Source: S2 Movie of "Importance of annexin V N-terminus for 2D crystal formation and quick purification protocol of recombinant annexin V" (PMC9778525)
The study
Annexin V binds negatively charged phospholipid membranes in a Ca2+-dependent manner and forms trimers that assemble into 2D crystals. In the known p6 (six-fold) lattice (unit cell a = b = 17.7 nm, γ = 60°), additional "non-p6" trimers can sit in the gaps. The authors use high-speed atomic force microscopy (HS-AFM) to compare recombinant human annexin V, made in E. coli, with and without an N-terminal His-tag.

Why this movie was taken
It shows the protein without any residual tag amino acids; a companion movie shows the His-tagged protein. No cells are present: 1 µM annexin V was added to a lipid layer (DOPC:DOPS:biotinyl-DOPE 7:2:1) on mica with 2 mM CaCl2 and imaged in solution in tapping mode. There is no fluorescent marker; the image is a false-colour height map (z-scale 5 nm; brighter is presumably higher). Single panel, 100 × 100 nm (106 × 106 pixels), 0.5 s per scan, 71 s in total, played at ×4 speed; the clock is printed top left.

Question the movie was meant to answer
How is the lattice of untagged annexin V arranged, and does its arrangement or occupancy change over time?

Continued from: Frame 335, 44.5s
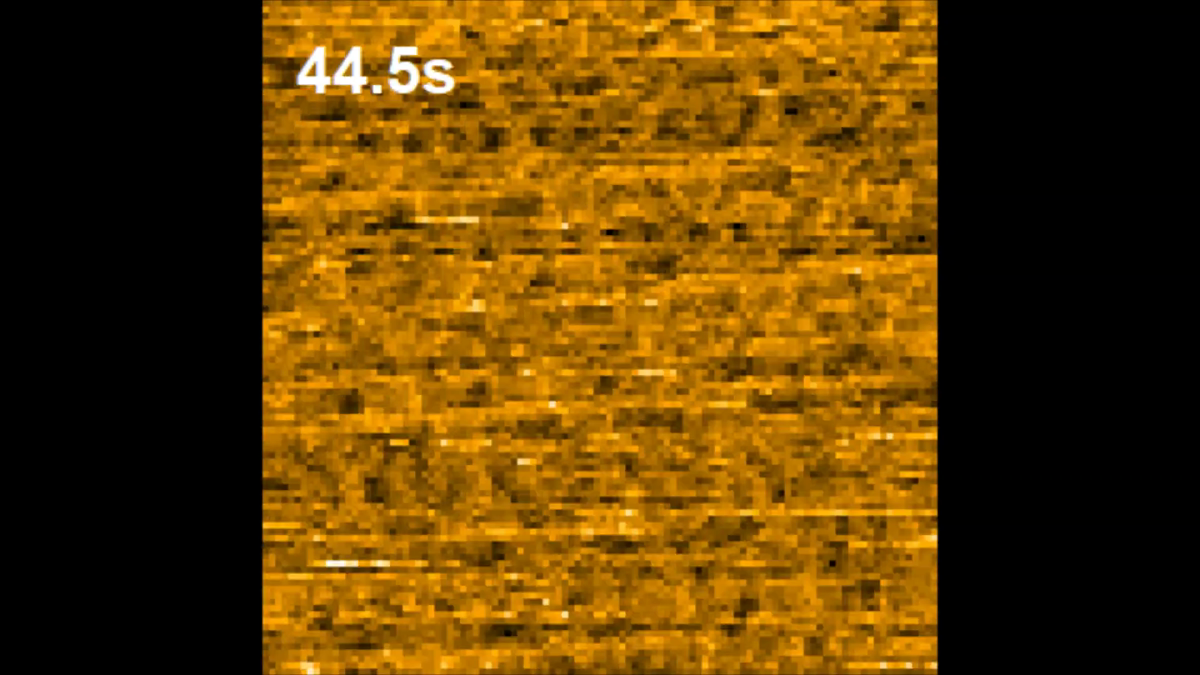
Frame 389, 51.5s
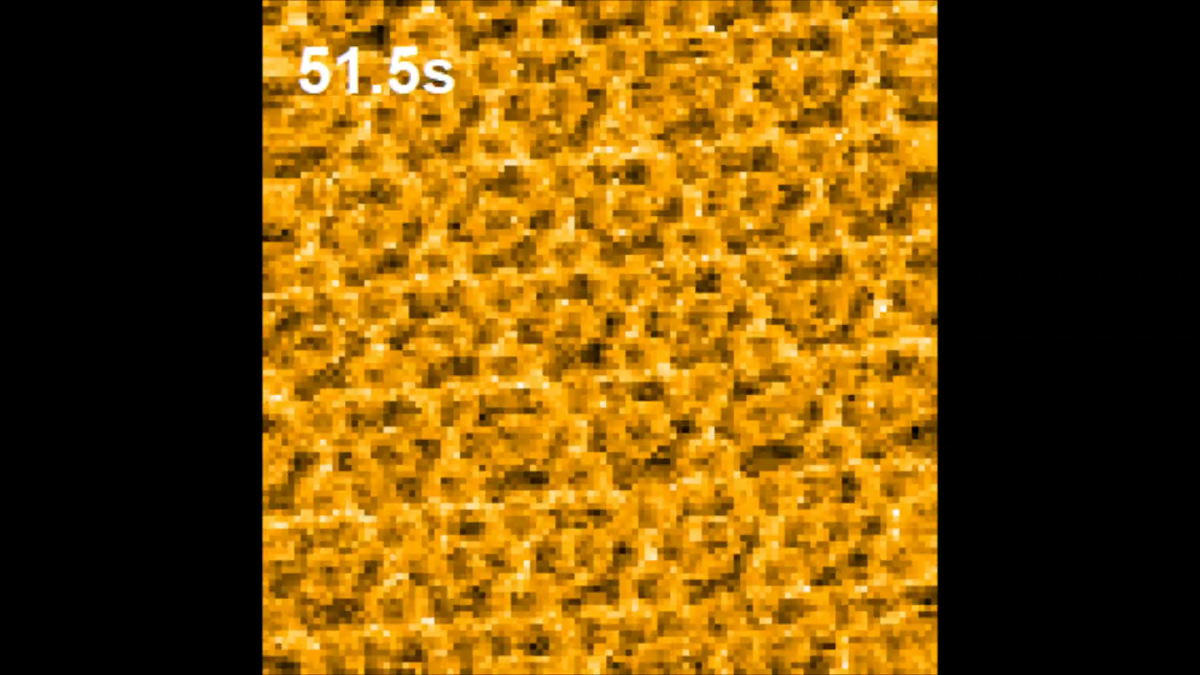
Annexin V kept its p6 crystal throughout. Detail is patchy or hidden in several scans, returns at 46 s and almost everywhere at 49 s, is masked at 50.5 s, and is back across the field at 51.5 s. Hundreds of contacts would hardly break and re-form in register within about a second, and the same repeat is recoverable in the masked scans too, so tip contact is what fluctuates.

At 51.5 s, ring-like units stand about 19 nm apart in half-offset rows some 16 nm apart, as expected for a six-fold cell. Smaller raised junctions between them, the probable framework trimers, have a central dip of their own, which suggests that a gap ring's dip may come from trimer structure and need not mean rotation. Gap rings look broader and less sharply divided, as expected if those trimers are looser or averaged over orientations, though noise could contribute.

Every resolved gap holds protein. The darkest patches are mostly short grooves beside rings, not clear vacancies. The two pits seen earlier have drifted out of the field, so their later fate cannot be followed.

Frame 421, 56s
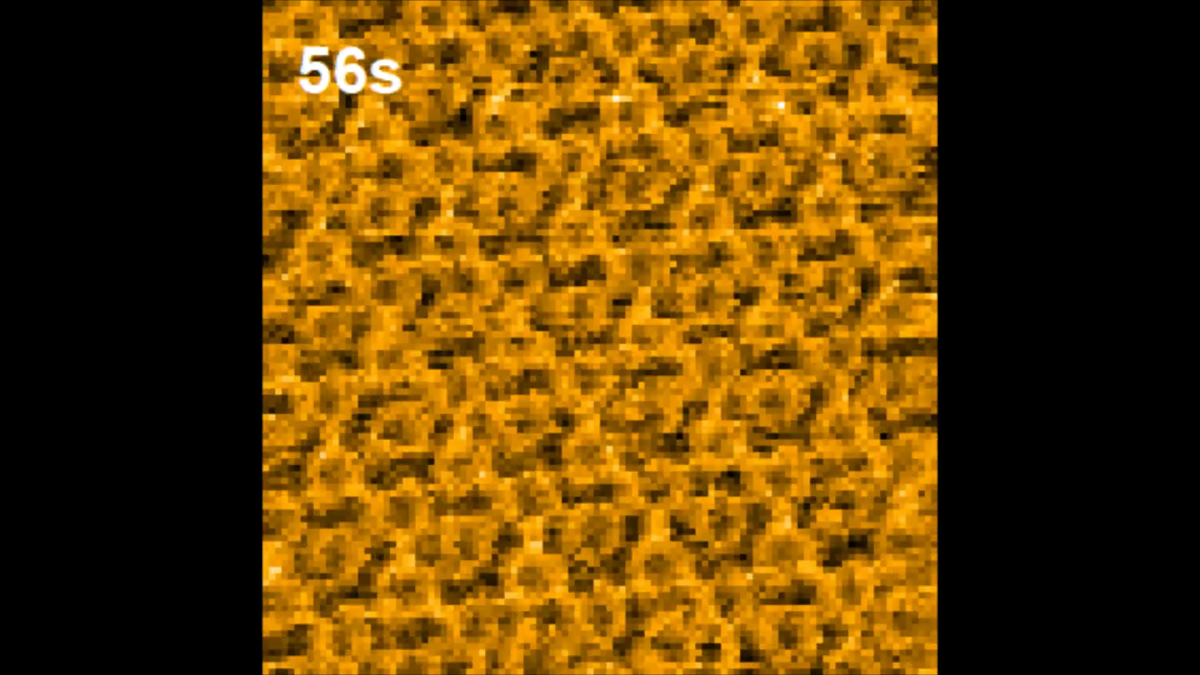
Annexin V shows its longest well-resolved run so far: throughout these 4.5 s its p6-like crystal stays readable across nearly the whole field, without melting or lasting loss of protein. By 56 s the sheet has shifted only about 3 nm as a unit, probably by drift, with rings about 19 nm apart in half-offset rows.

Every resolved gap still holds a ring, with no convincing vacancy. From other work, the p6 framework contributes two trimers per cell and a filled gap adds a third (PMC6957514), so the roughly 32 cells in this field hold some 95 trimers if all gaps are full.

Compact triangular units, probably framework trimers, meet along raised bridges, while short grooves partly separate the gap rings from them. That fits gap trimers held mainly by Ca2+-dependent membrane binding and confined by their neighbours. Over this run each framework trimer repeats the same three-fold outline from scan to scan, whereas gap outlines vary about twice as much and average to a nearly round ring. The gap trimers probably change orientation, as known from faster recordings, where single turns take about 18 ms (PMC6255864). At 0.5 s per scan no single turn can be followed, and exchange for identical trimers would look the same.

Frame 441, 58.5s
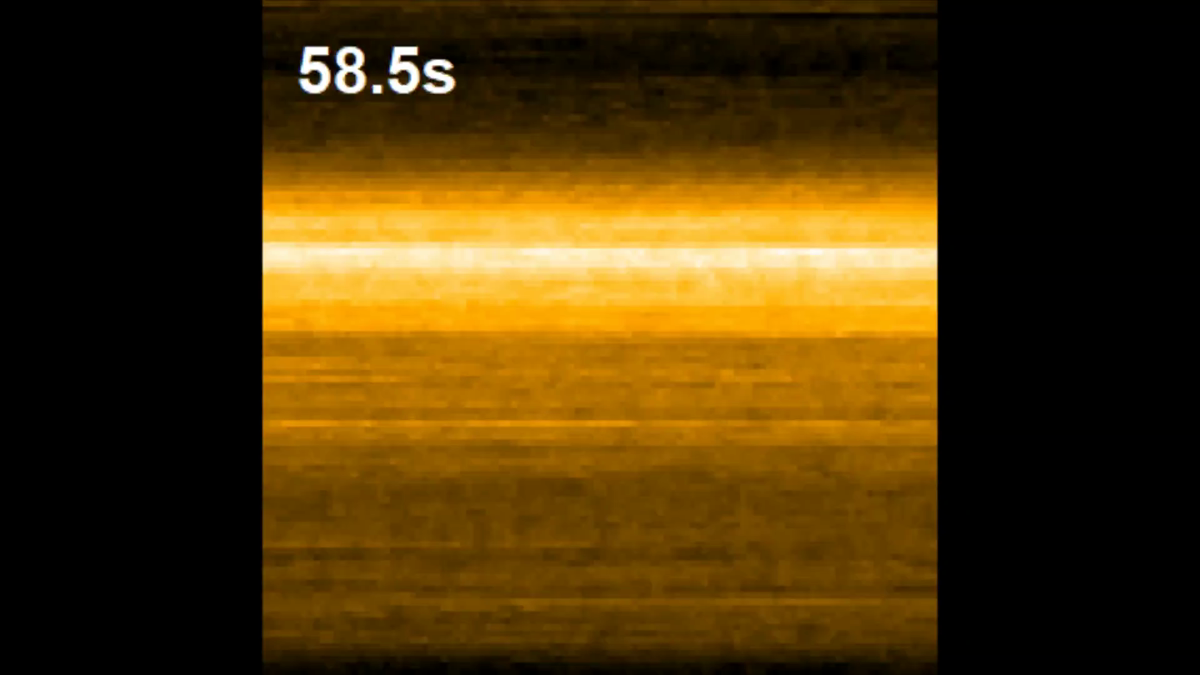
Annexin V's crystal was still plainly resolved at 56.5 s, with grooved gap rings and compact framework trimers in the same half-offset rows across the middle of the field and no clear new vacancy. After that single trimers are hard to follow. Scattered grooves and rings survive at 57–57.5 s, relief is very weak over most of the sheet at 58 s, and at 58.5 s height swings in bands spanning every scan line, as expected if the tip has stopped tracking the surface.

The flat-looking scan at 58 s does not show bare lipid. Averaging over the repeat recovers the same lattice, at the same spacing and orientation, at 57, 57.5 and 58 s, and a faint trace remains even at 58.5 s. The trimers therefore stayed packed while the tip lost height contrast. Still, an unstable tip could have dislodged individual trimers, and gap occupancy cannot be read during this stretch.

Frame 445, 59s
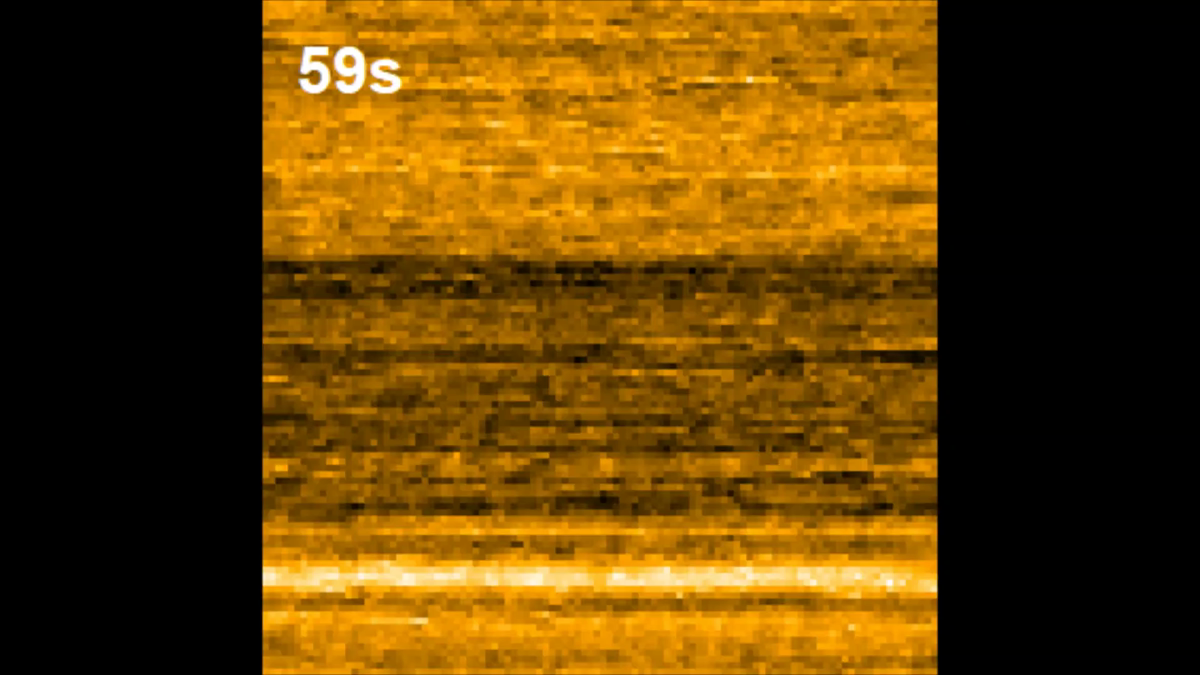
Annexin V's crystal is still in place at 59 s, although single trimers cannot be read. Fine height variation has returned across the field after the smooth bands at 58.5 s, so the tip is touching the surface again. Short dark stretches in the middle and lower sheet look disordered by eye, but averaging over the repeat recovers the same lattice, at the same spacing and orientation as before the disturbance. They are pieces of the grooves between gap and framework trimers, so most of the sheet neither melted nor detached.

The abrupt dark and bright bands run the full width of the scan, so they do not mark protein lost from, or piled up on, the membrane. This loss of tracking was more severe than earlier ones, and the returning tip could press harder on loosely held gap trimers. Averaging many cells cannot exclude a few lost ones, so their occupancy needs checking once rings are resolved.

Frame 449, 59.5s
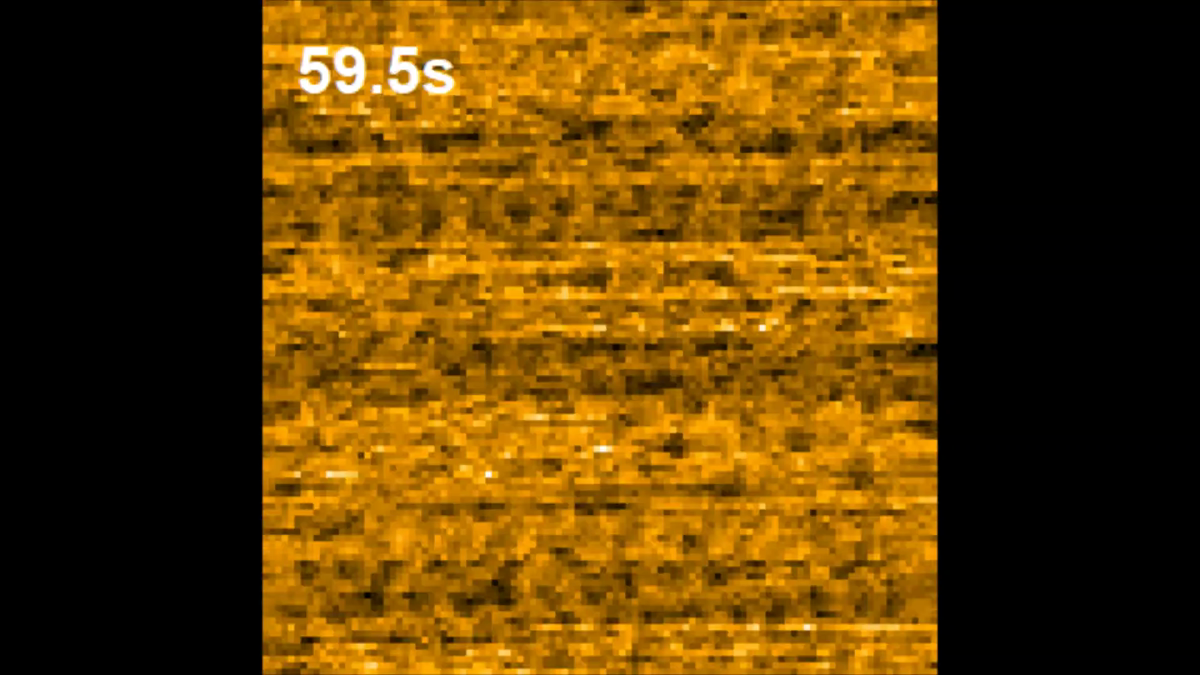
Annexin V's crystal survived the loss of tracking. By 59.5 s, faint rings of protein with central dips and dark surrounding grooves are readable again in the upper sheet, with neighbouring dips about 19–20 nm apart. Patchy grooves also return in the lower sheet. Averaged over the repeat, the whole scan shows the same six-fold cell, in the same orientation and nearly the same register as at 57–58 s. Rebuilding this order from scattered protein within half a second or so is implausible, because monomers would have to bind, form trimers and pack in register. The tip has regained contact with a sheet that stayed in place, probably held by its lateral and Ca2+-dependent membrane contacts.

The rings suggest that at least some gaps still hold non-p6 trimers, so wholesale loss is now unlikely. No deep pit like the early one stands out, and the small dark spots are no larger than ring dips or groove fragments. Rings are still unreadable over much of the sheet, however, so isolated lost or displaced trimers cannot be excluded, and trimer orientation cannot be judged here.

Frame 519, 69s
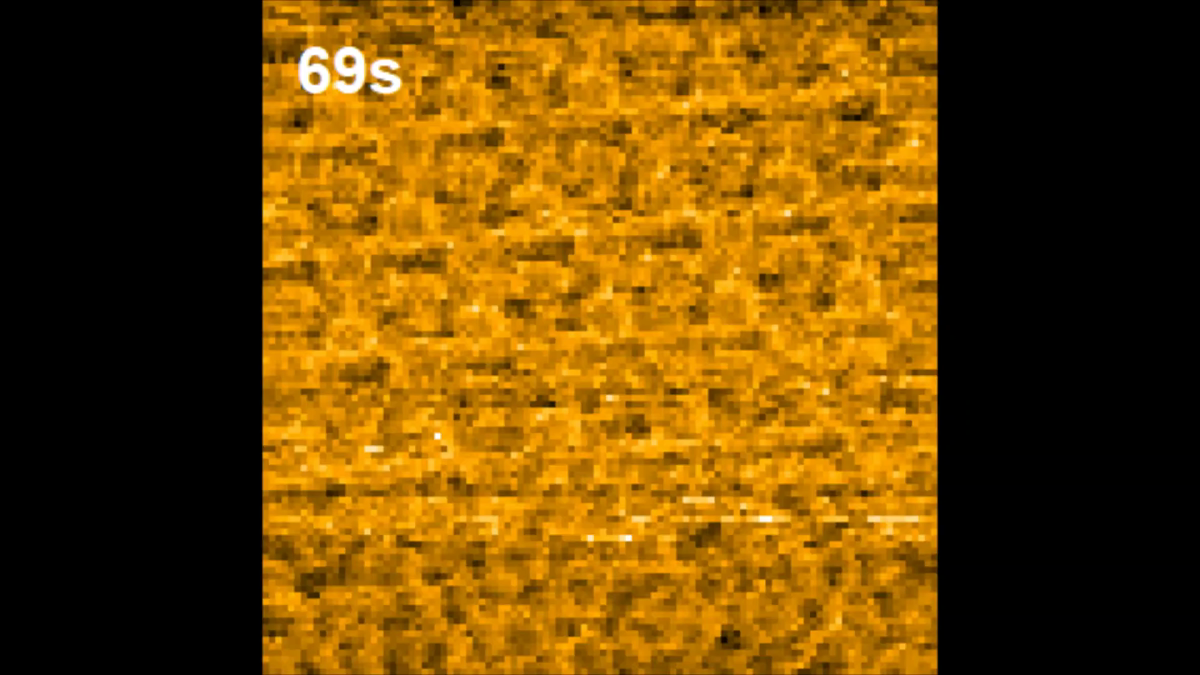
Annexin V's crystal came through the 58 s loss of tracking, as scattered rings suggested at 59.5 s. By 62.5 s, rings with central dips and dark grooves fill the sheet above and below one streaked band, with framework protein between them. Nearly every resolved gap holds a ring and no lasting deep pit stands out, so the disturbance left no visible large-scale damage. Lateral contacts and Ca2+-dependent membrane binding probably kept the trimers in place, though isolated losses that were quickly refilled would be missed.

Lattice detail becomes patchy at 64 s and largely unreadable at 66–67 s, then returns faintly across much of the sheet at 69 s. Short grooves now recur about 19 nm apart along rows, close to the p6 cell, so fluctuating tip contact again fits better than melting. The small dark spots at 69 s are no wider than groove fragments and do not show missing trimers. Shallow, noisy ring outlines still leave rotation and like-for-like exchange of gap trimers unresolved.

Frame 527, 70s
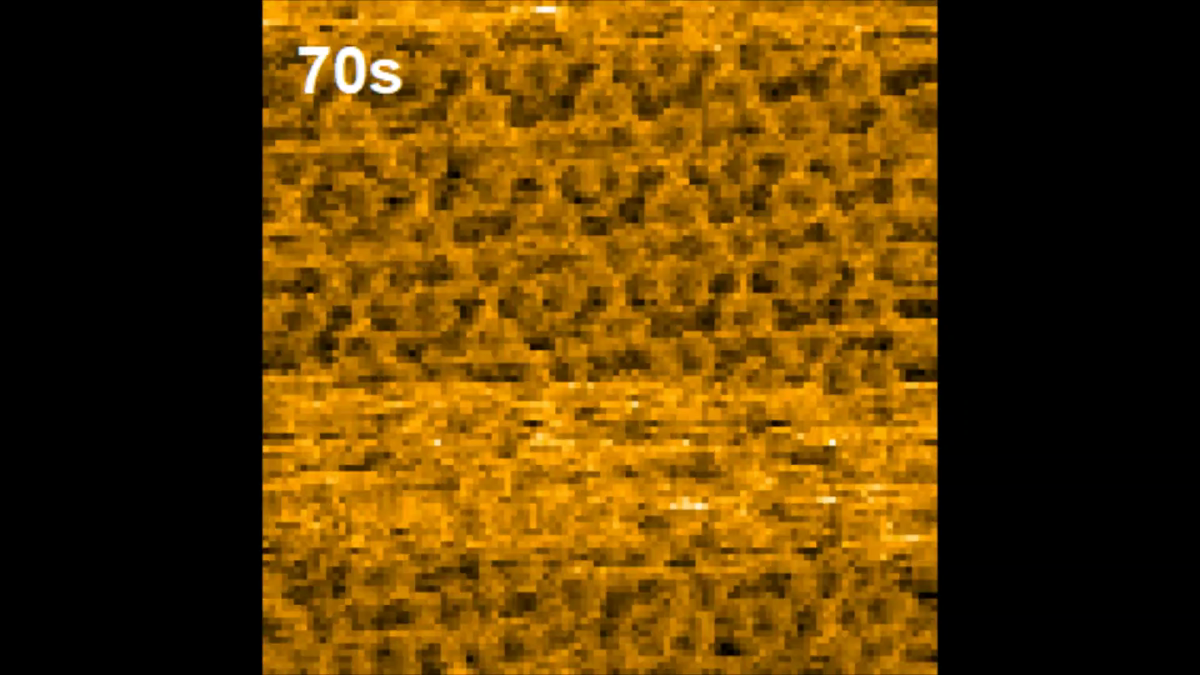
Annexin V's p6-like crystal is still intact near the end of the recording. At 69.5 s only its upper edge and scattered patches are readable. By 70 s compact, roughly triangular units, probably framework trimers, and broader grooved rings fill the upper half, and similar texture returns at the bottom. The featureless band between them spans whole scan lines, so it marks poor tip contact, not melted protein.

Rings again stand about 18–19 nm apart in half-offset rows roughly 16 nm apart, as in the resolved scans before the 58 s disturbance. In the readable areas nearly every gap holds a ring, and none shows a trimer-sized pit. The small dark spot near the bottom, present in about the same place at 69 s, is only a few nanometres wide, probably a groove between trimers.

Untagged annexin V thus keeps its arrangement and high gap occupancy, within what these scans resolve. Gap rings remain less sharply divided than framework trimers, which fits looser hold, but rotation or like-for-like exchange is still unproven.

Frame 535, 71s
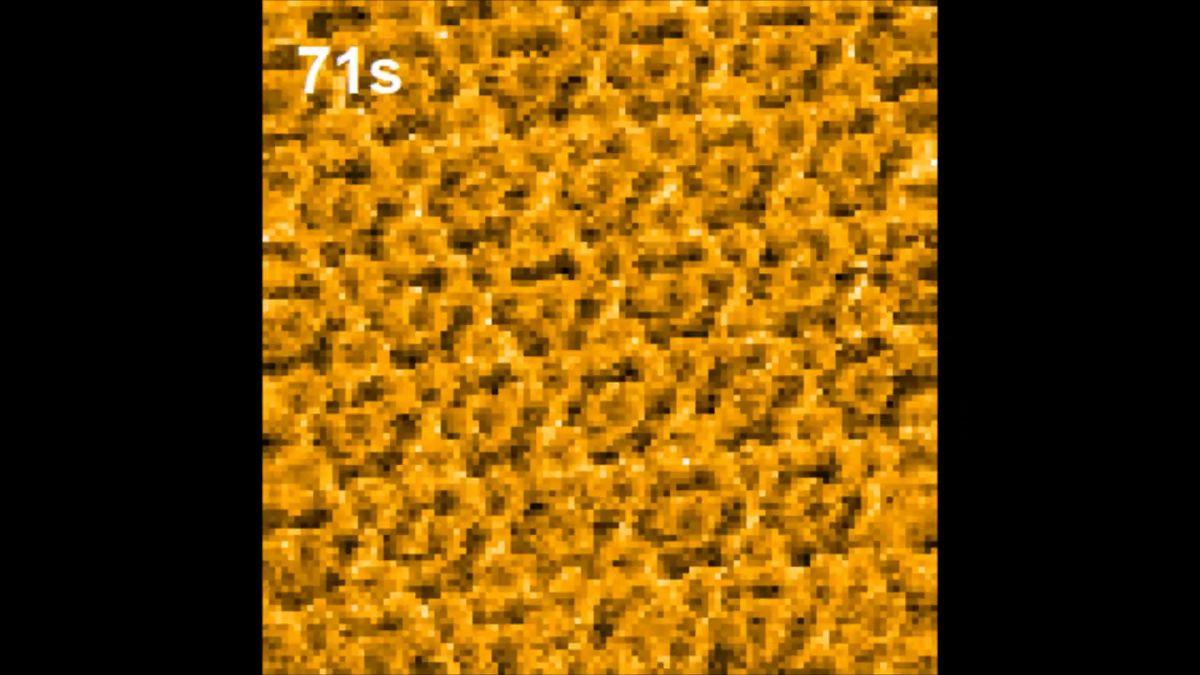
Annexin V ends the recording with its p6-like crystal intact. Much of the middle and lower sheet is unreadable at 70.5 s, yet by 71 s the lattice is resolved almost edge to edge, again too quick a recovery for trimers to have dispersed and repacked. Rings of protein about 10 nm across, near a trimer's known size, stand some 19 nm apart in half-offset rows, each partly separated by short grooves from the compact framework trimers around it.

Every resolved gap appears occupied. The longest dark groove, above a ring in the middle of the sheet, is only 2–3 nm wide, too narrow for a missing trimer, and the small spot near the bottom has faded into ordinary groove texture. Neighbouring rings differ in outline, which could reflect different trimer orientations or scan noise. Over 71 s untagged annexin V thus keeps its arrangement and its filled gaps. The exceptions are two small framework defects seen early, one of which shifted once before both drifted out of the field still open. Like-for-like exchange of gap trimers remains unresolved.

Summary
Annexin V binds the phosphatidylserine-containing lipid layer through Ca2+. From other work, it assembles into trimers, which pack side by side into a p6 framework whose gaps can hold extra non-p6 trimers (PMC6957514). Here the crystal was already formed at 0 s and stayed in place for 71 s. Grooved protein rings, about 10 nm wide and 19 nm apart in half-offset rows, fit trimers occupying every resolved gap; compact three-fold units between them are probably framework trimers.

Detail faded repeatedly (12, 35, 44.5, 58–59 s), but the same repeat can be recovered by averaging in those scans too, with only a trace at 58.5 s. Tip contact varied while the crystal stayed. A deep pit 6–7 nm across, beside a framework trimer and not in a gap, shifted by about 6 nm relative to the lattice between 17.5 and 18 s. It left the field by drift at about 34 s, still open. A second, similar pit drifted in at 34 s and out after 38 s, also unfilled.

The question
The movie largely answers it. Untagged annexin V forms a p6-like lattice (fitted cell 18.8 by 19.3 nm, 120°, within drift and calibration error of 17.7 nm) with no empty gap among the roughly 25 that can be followed per clear scan. Arrangement and gap occupancy show no lasting change in clear scans from 0 to 71 s, although drift replaces part of the field and like-for-like exchange would go unseen.

The clear change is the single shift of the early framework defect. Gap trimers keep their sites but not a fixed outline, which fits changing orientation; 0.5 s scans cannot show single turns. The companion movie of tagged protein shows about 20 dark discs, 10–11 nm wide and spaced like the lattice gaps. Empty gaps would therefore be visible here, and the tag may lower gap occupancy, though one movie of each is not proof.

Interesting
1. The framework defect shifted about a third of a turn around a framework trimer, yet stayed unfilled for 33 s despite 1 µM protein. A subunit may have hopped into the hole, or an incomplete trimer turned; a tip change at that moment could contribute. The shift is fairly certain, its cause is not. Test: remove single subunits or trimers by tip force away from the edge, and follow refilling and hopping at several protein concentrations.

2. Averaged by site, framework trimers repeat a three-fold outline, while gap rings are nearly round and vary about twice as much between scans. Gap trimers are probably reorienting, as faster recordings have shown, with dwell times of about 10–100 ms (PMC6255864). Confidence is moderate, because tip shape also distorts rings. Test: line-scan single gap trimers of tagged and untagged protein at millisecond resolution.

3. The lattice persisted through the tracking loss at 58–59 s, and every gap resolved afterwards was filled. Even loosely held gap trimers may be well anchored by Ca2+-dependent membrane binding. Survival is near certain; resistance to force is a guess, because the applied force is unknown. Test: raise tapping force stepwise at different Ca2+ concentrations and count trimers lost from each site type.

